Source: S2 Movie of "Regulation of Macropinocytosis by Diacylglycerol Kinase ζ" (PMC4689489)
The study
The authors compare immortalised mouse embryonic fibroblasts (MEFs) that are wild type or lack DGKζ. They study macropinocytosis, in which cells take up extracellular fluid in large vesicles, and ask whether DGKζ has a part in it. Cells are serum-starved overnight, stimulated with platelet-derived growth factor (PDGF) and filmed live.

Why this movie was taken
It is the higher-magnification view of wild-type MEFs, accompanying a wider view of wild-type cells and a movie of DGKζ-null cells. Single panel, phase contrast as described in the methods, with no fluorescent marker. One image every 10 s for 30 min; the printed clock (h:min:s) runs from 00:00:00 to 00:29:50. Scale bar 10 µm. This caption does not restate the PDGF treatment, but the text does; the dose is given as 25 ng/ml in the methods and 50 ng/ml in the related captions. The exact delay between PDGF addition and the first frame is not given.

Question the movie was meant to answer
What happens at the surface and inside wild-type fibroblasts over 30 min of PDGF stimulation, where and when?

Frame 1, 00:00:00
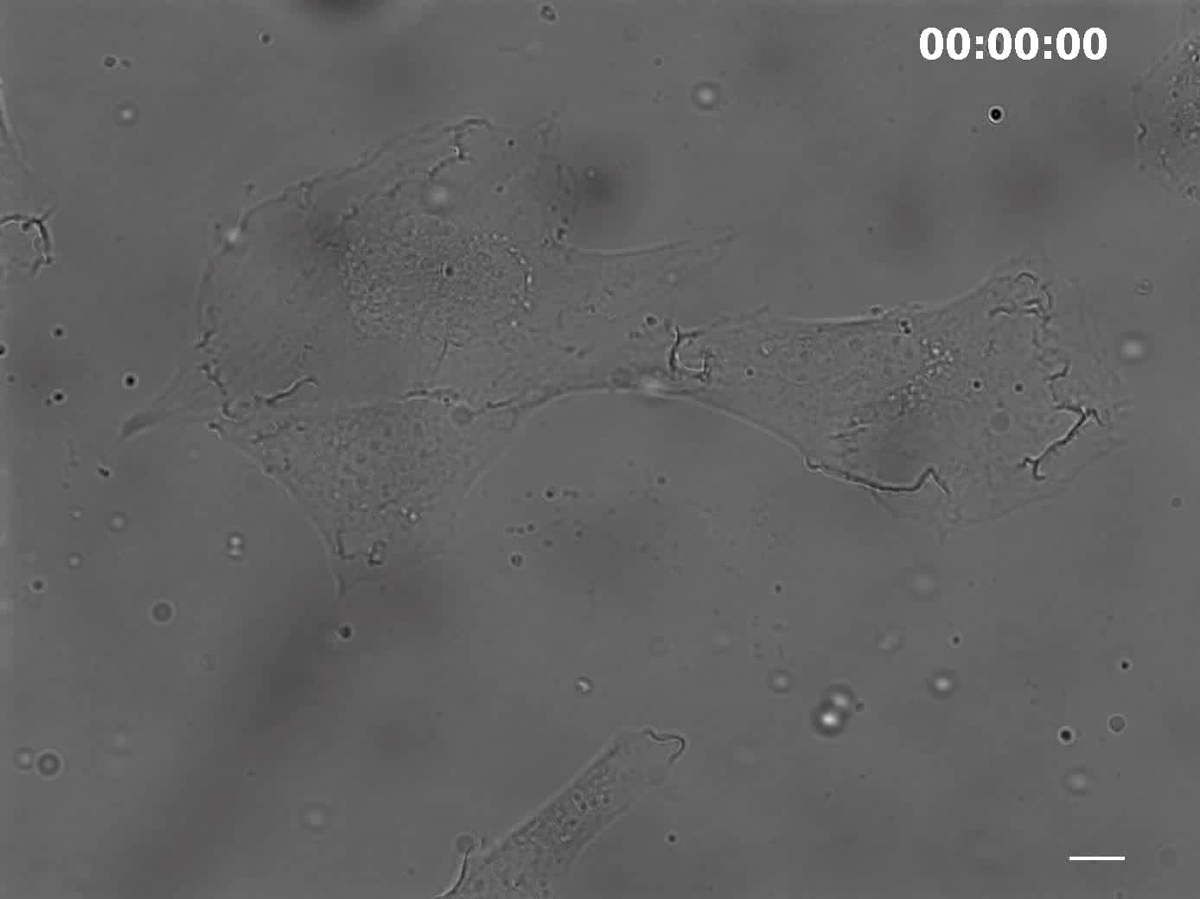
These fibroblasts are set up to drink: PDGF receptors at the plasma membrane activate PI3-kinase and Rac, and in fibroblasts generally this drives branched actin to push up sheets of membrane, the ruffles. Some ruffles curl, close at the rim and pinch off fluid as macropinosomes, which move inward, shrink and mature. DGKζ turns diacylglycerol into phosphatidic acid and has been linked to Rac release; these wild-type cells show what the pathway does with the enzyme present.

The cells are well spread, with thin lamellae and granular centres, and several touch. Their surfaces already carry folds: the polarised cell with the broad lamella has sharp, dark, kinked lines along one flank and set back from its faint leading edge, where upright membrane lengthens the light path. Shorter folds mark its narrow tail and the margins of its neighbours, and one curls at the tip of the spindle-shaped cell. After overnight starvation, this much folding suggests that PDGF is probably already acting, though basal ruffling cannot be excluded and a still image cannot show whether the folds are moving. Small bright vesicles cluster in the cell's interior, probably pre-existing endosomes, lysosomes or lipid droplets. I see no clear crop of large, pale macropinosomes behind the ruffles yet.

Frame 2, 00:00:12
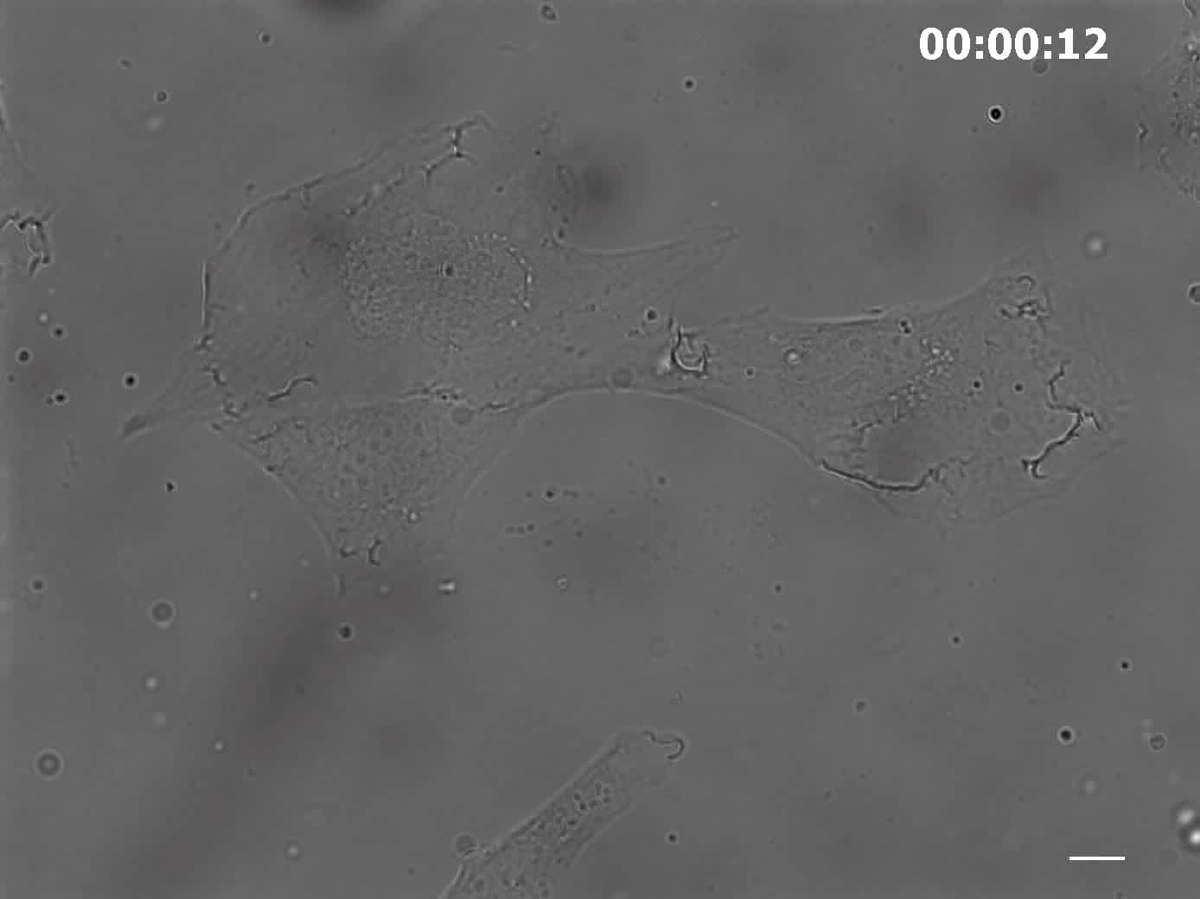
The folds are live ruffles. Within 12 s several have changed shape while the cell outlines have barely moved, so the cells are remodelling actin in the sheets on their surface rather than migrating. This answers the doubt left by the still image, although it does not by itself prove that PDGF is the cause.

In the polarised cell, the sharp peak at the inner end of the flank ruffle has broken into short, fainter folds, while the rest of the ridge stays dark. That end has probably folded down or lost its actin support. The ruffle behind the leading edge keeps nearly the same shape, so turnover is local. The fold at the narrow tail has curled into a tighter cup, the shape from which a macropinosome could form, but I cannot see it seal. The large neighbour's outer margin has sharpened into a darker line, probably a newly lifting edge. No vesicle can yet be traced inward from a ruffle.

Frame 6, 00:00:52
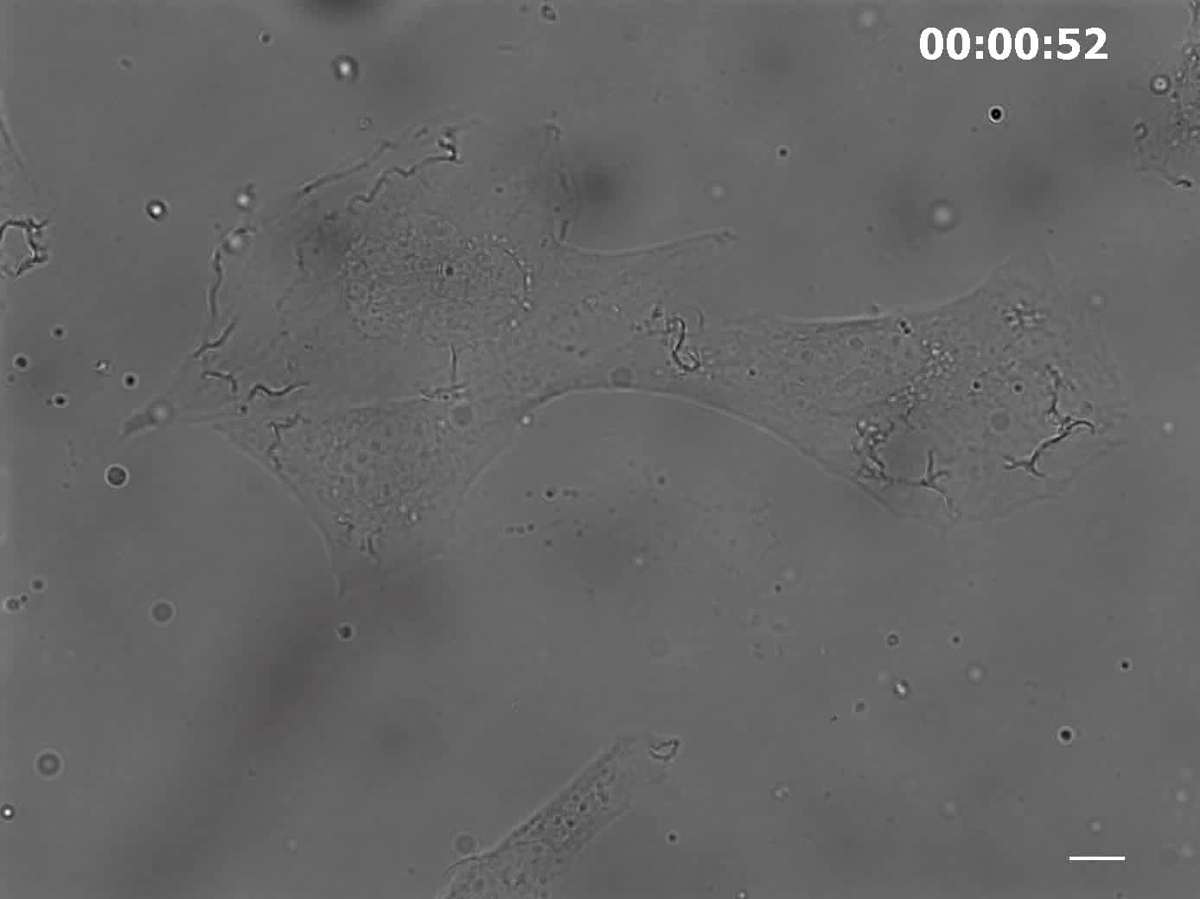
The polarised cell is folding its flank ruffle back onto its dorsal surface, the step at which fluid could be trapped. The ridge, roughly 20 µm long, shortens progressively from its tail-side end within about 30 s. A crowd of small folds and bright, rounded profiles builds up just inside it, while its front-side end becomes a branched fold. Probably the actin is disassembling and the sheet is buckling inward. At the front corner a second small ruffle crumples faster, within about 20 s, and its dark folds give way to a compact cluster, about 7 µm wide, of bright rounded profiles. Those profiles, like the ones at the flank, may be newly forming macropinosomes, but crumpled membrane in phase contrast would look similar.

The ruffle near the leading edge persists and gains side branches, so its actin is still being renewed while the flank collapses. The cup at the tail has opened into a sinuous fold without leaving a clear vacuole, so curling does not guarantee closure. In the large neighbour, the marginal ruffle splits into segments and fresh folds appear farther in, while the spindle cell's tip curls into a small, nearly closed loop. Cell outlines hold steady.

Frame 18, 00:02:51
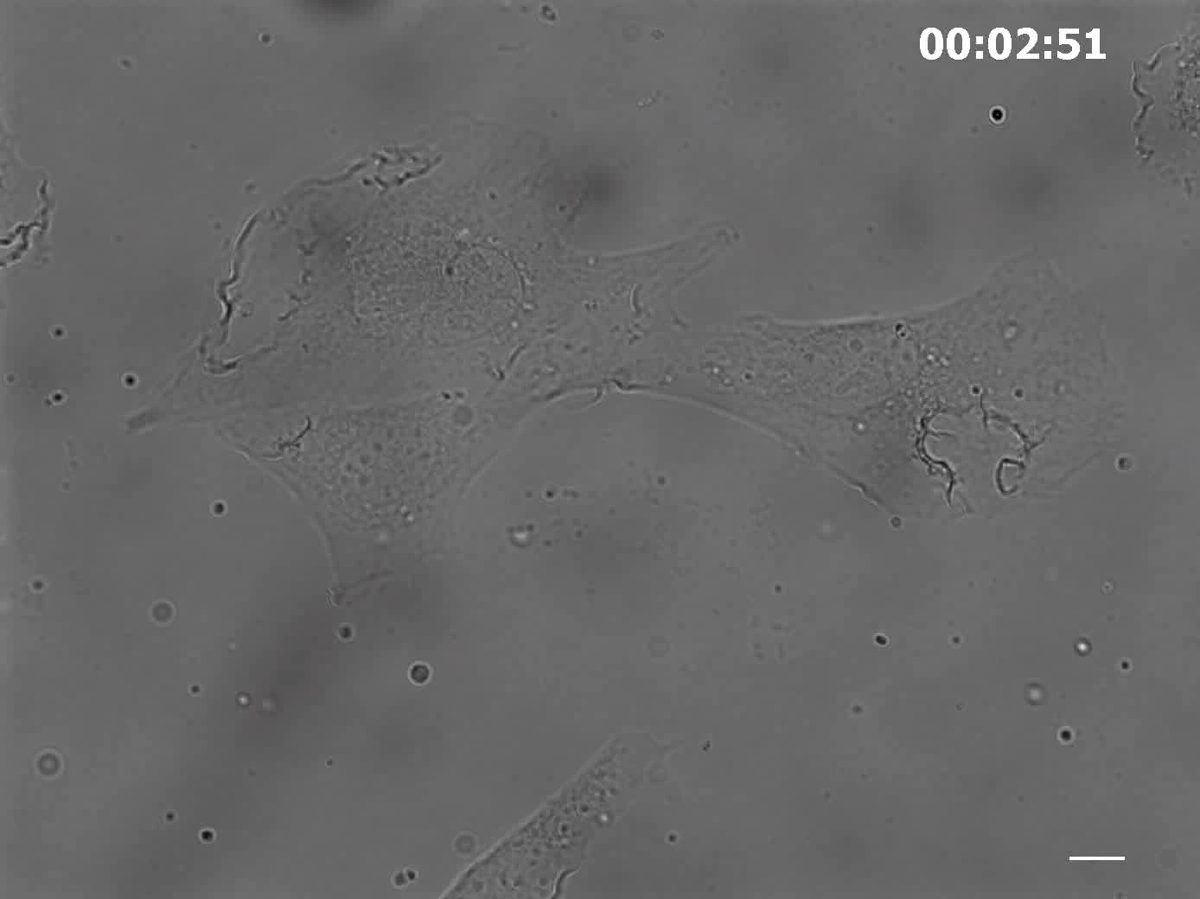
The polarised cell is assembling what looks like a circular dorsal ruffle, the form PDGF classically induces in fibroblasts. The crumpled flank folds travel about 10 µm inward over two minutes, first as loose fragments, then from about 00:02:11 as one dark, branched ridge. The ruffle behind the leading edge moves the opposite way, and the gap between them halves from roughly 35 to 17 µm. The earlier idea of a collapsing flank ridge needs correcting: its actin was probably being rebuilt farther in, as a travelling wave. The ring is still open, although its outer arc ends in a tight hook that could become a cup.

The front corner goes further. The cluster left by its crumpled ruffle merges, and by 00:02:31-00:02:51 mainly one smooth, bright body about 2-3 µm wide remains with no fold around it: the first plausible macropinosome.

In the large neighbour, marginal segments join into a long ruffle, with a second row of folds facing it inside. The tail fold and spindle-tip loop flatten without leaving a clear vacuole. The rounded profiles at the flank also fade as the folds move on, so they were probably mostly crumpled membrane.

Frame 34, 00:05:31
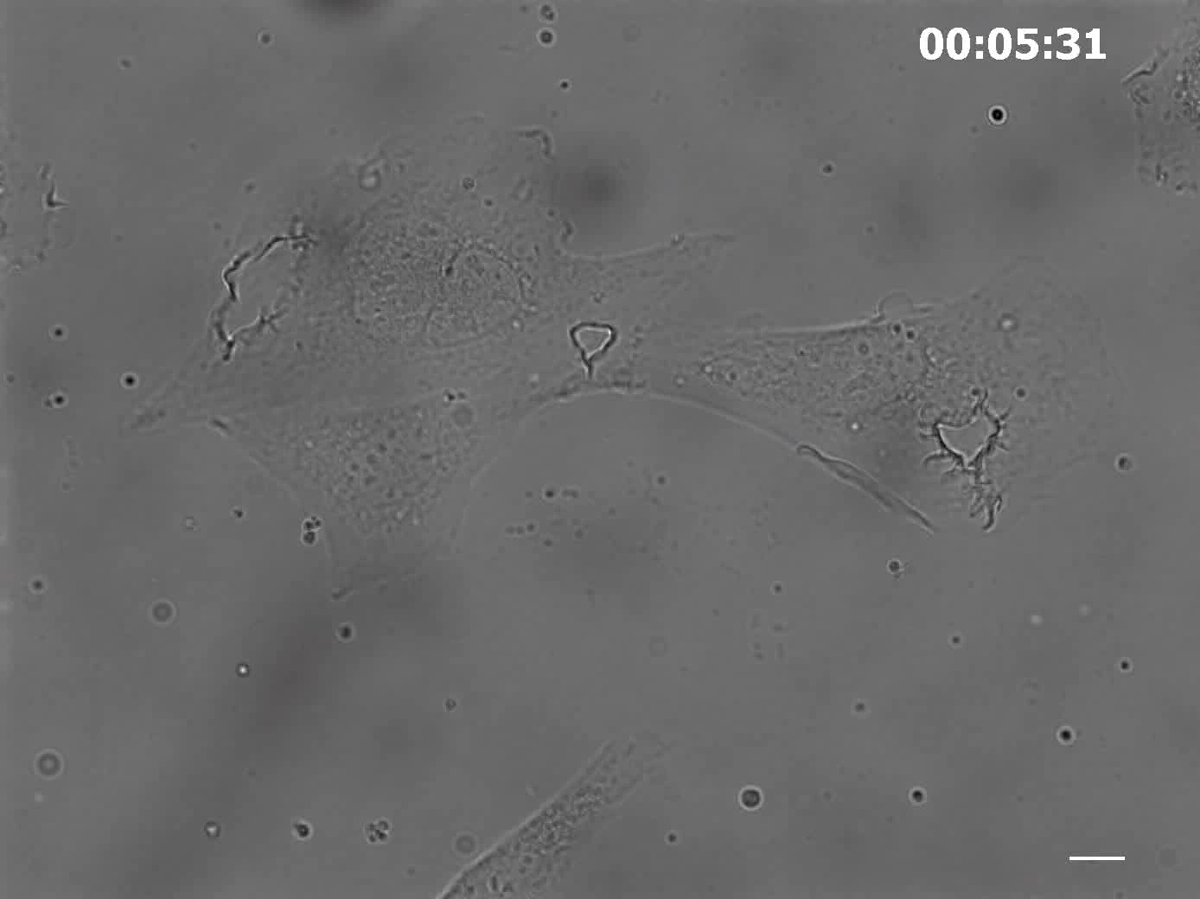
The polarised cell has closed its open ruffle into a true circular dorsal ruffle, which is now constricting. The two facing ridges draw together, and between about 00:03:42 and 00:04:41 their outer ends crumple into one another, hook included, shutting off the gap. The remaining ring then shrinks slowly to about 10 µm, its wall throwing off short outward pleats, as if membrane were being gathered. Probably an inward-moving actin wave is closing the rim over trapped fluid, but the floor is still visible and nothing has sealed there. The front-corner macropinosome candidate rounds up into a bright, dark-rimmed vesicle and stays within 1 µm of the same place, outlasting its ruffle by minutes.

The process repeats elsewhere: by about 00:04:11 faint arcs lie where the tail meets the large neighbour; they join over the next 40 s and tighten to a sharp 8 µm triangle. The neighbour's long ruffle retracts into a C-shape, open on its nuclear side. Its far end crumples away by about 00:05:01, leaving a bright, rounded vesicle about 3 µm wide, a second good candidate. Meanwhile the polarised cell's concave edge repeatedly lifts and flattens a straight peripheral ruffle, so linear and circular ruffling coexist.

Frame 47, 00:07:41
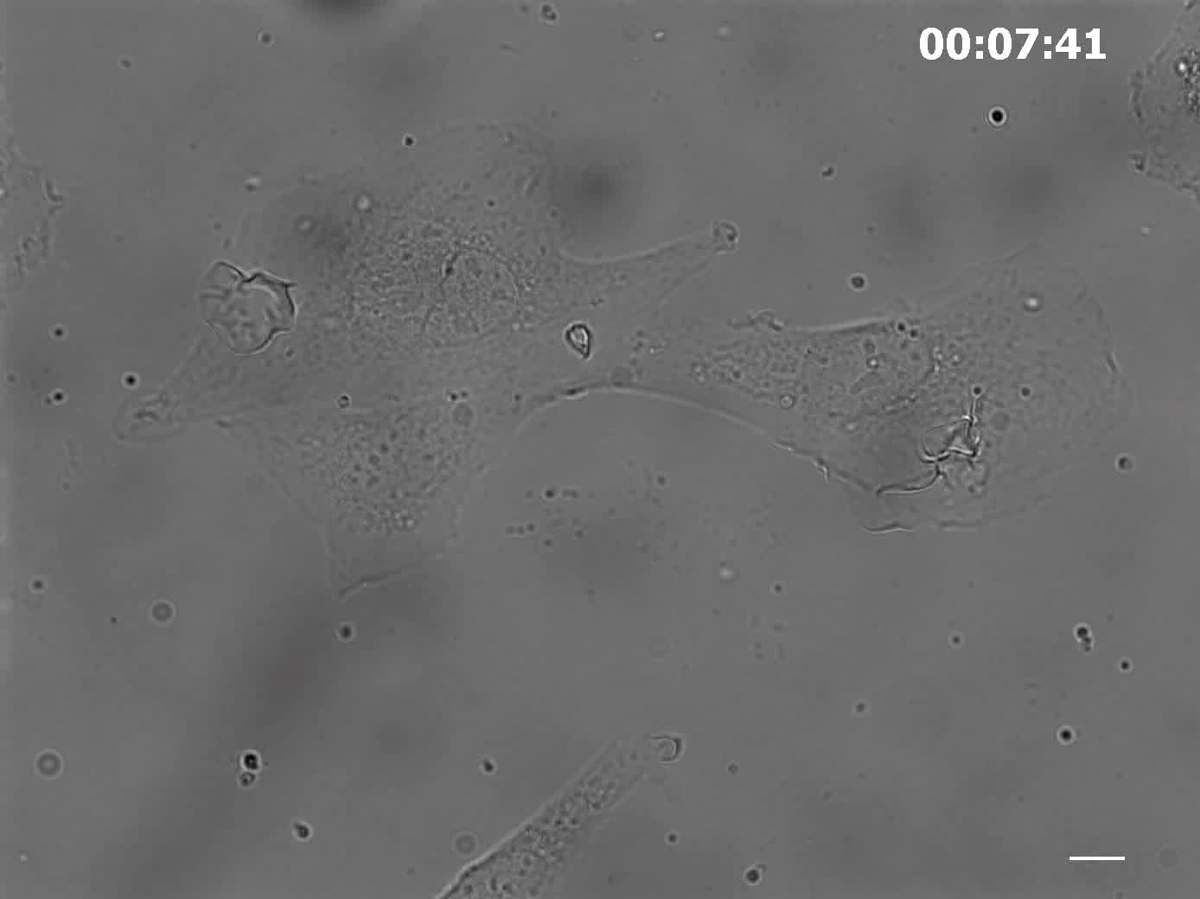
The dorsal ruffles are now closing, and the first vesicles are separating from them. In the polarised cell, the ring's lumen narrows to roughly 5 µm by 00:07:01, and its walls fold together over the next 20-40 s. The folded loop on its flank side flattens too, leaving a pale, rounded body about 4 µm wide and a smaller one beside it from about 00:07:11, just outside the dark folds; they may be macropinosomes. The front-corner vesicle fades and is gone between about 00:06:11 and 00:06:31, too abruptly for its earlier stability; rapid shrinkage, fusion back with the surface or a change of depth could each explain it.

The large neighbour joins its C-shape into a ring by about 00:06:11; its sharp walls then soften into a thin-edged, cup-like structure, probably as actin thins. Its 3 µm macropinosome moves about 4 µm toward the nucleus. A second vesicle, left where the crumpled upper hook of the C-shape had been, separates from the ring by about 00:06:51 and begins to follow. Inward transport is therefore already under way. The ring at the tail shrinks more slowly, to about 5 by 6 µm, so closure runs on a local clock.

The polarised cell also pushes a thin lamella beyond its flank from about 00:06:41, suggesting that Rac-driven actin assembly resumes at the periphery. Small cups form at the spindle cell's tip and the neighbour's projection.

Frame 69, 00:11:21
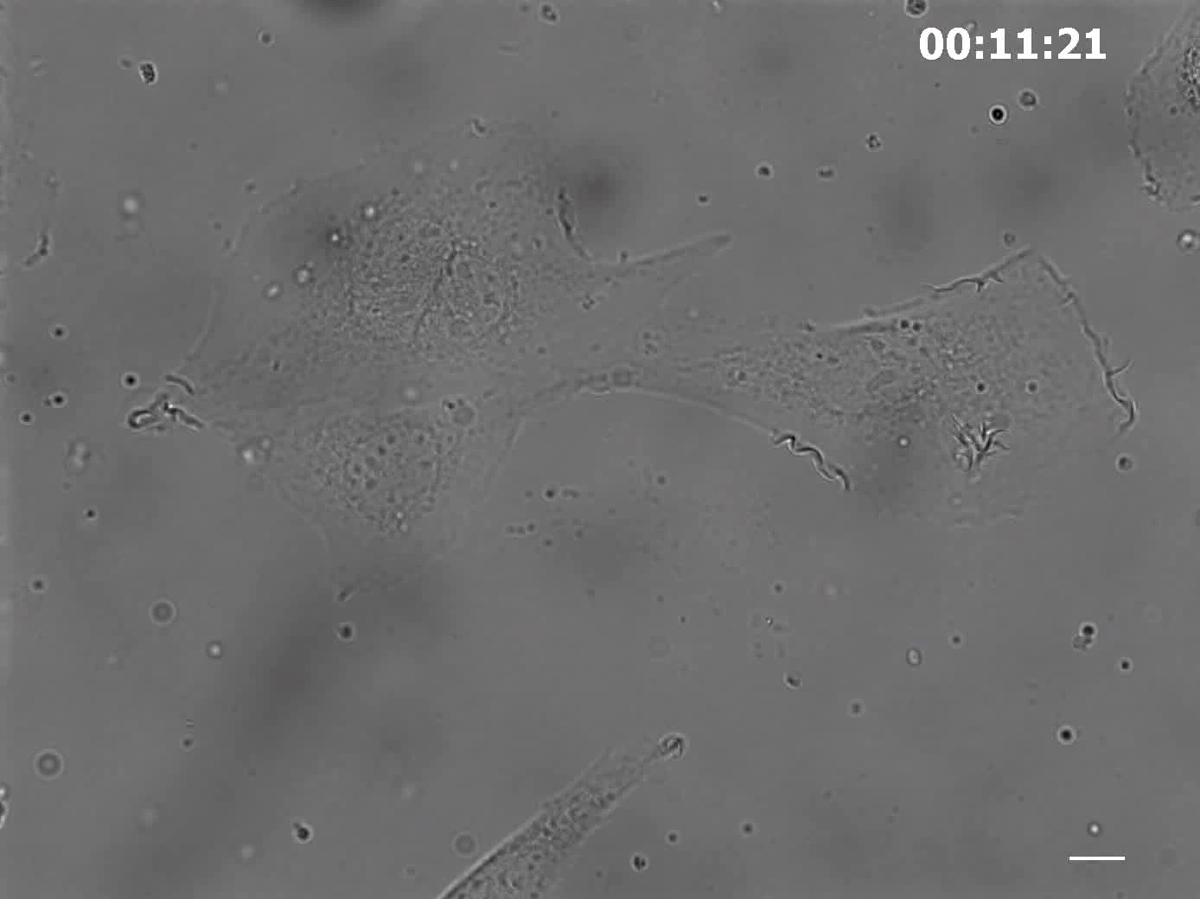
The large neighbour completes macropinocytosis at its dorsal ruffle and carries the products inward. Its ring, about 16 µm wide, regains sharp, pleated walls by 00:08:21, so its earlier softening was not a final inward bend. It then shrinks quickly, crumples into rounded pockets by 00:09:31 and is gone by about 00:10:50. From 00:10:11 bright vesicles emerge from the collapsing folds; two, each about 2 µm wide, persist and move toward the nucleus at roughly 4-5 µm/min, on the path of the two vesicles released earlier. Microtubule motors or actin flow could carry them. The small ring near the tail vanishes by about 00:08:51 and leaves no bright vesicle, so collapse without capture remains possible there.

The polarised cell's dorsal folds repeatedly open and refold, ending as a spiky tuft, while the pale body beside them persists to at least 00:10:30 and its small companion beyond. Its leading edge raises a ruffle from about 00:08:21 that grows to some 35 µm, and its concave edge follows. The neighbour ruffles along one margin, while a loop at its far corner forms and then crumples. Rac-driven actin assembly has probably shifted outward; competition for shared actin regulators could contribute, but this movie cannot test that.

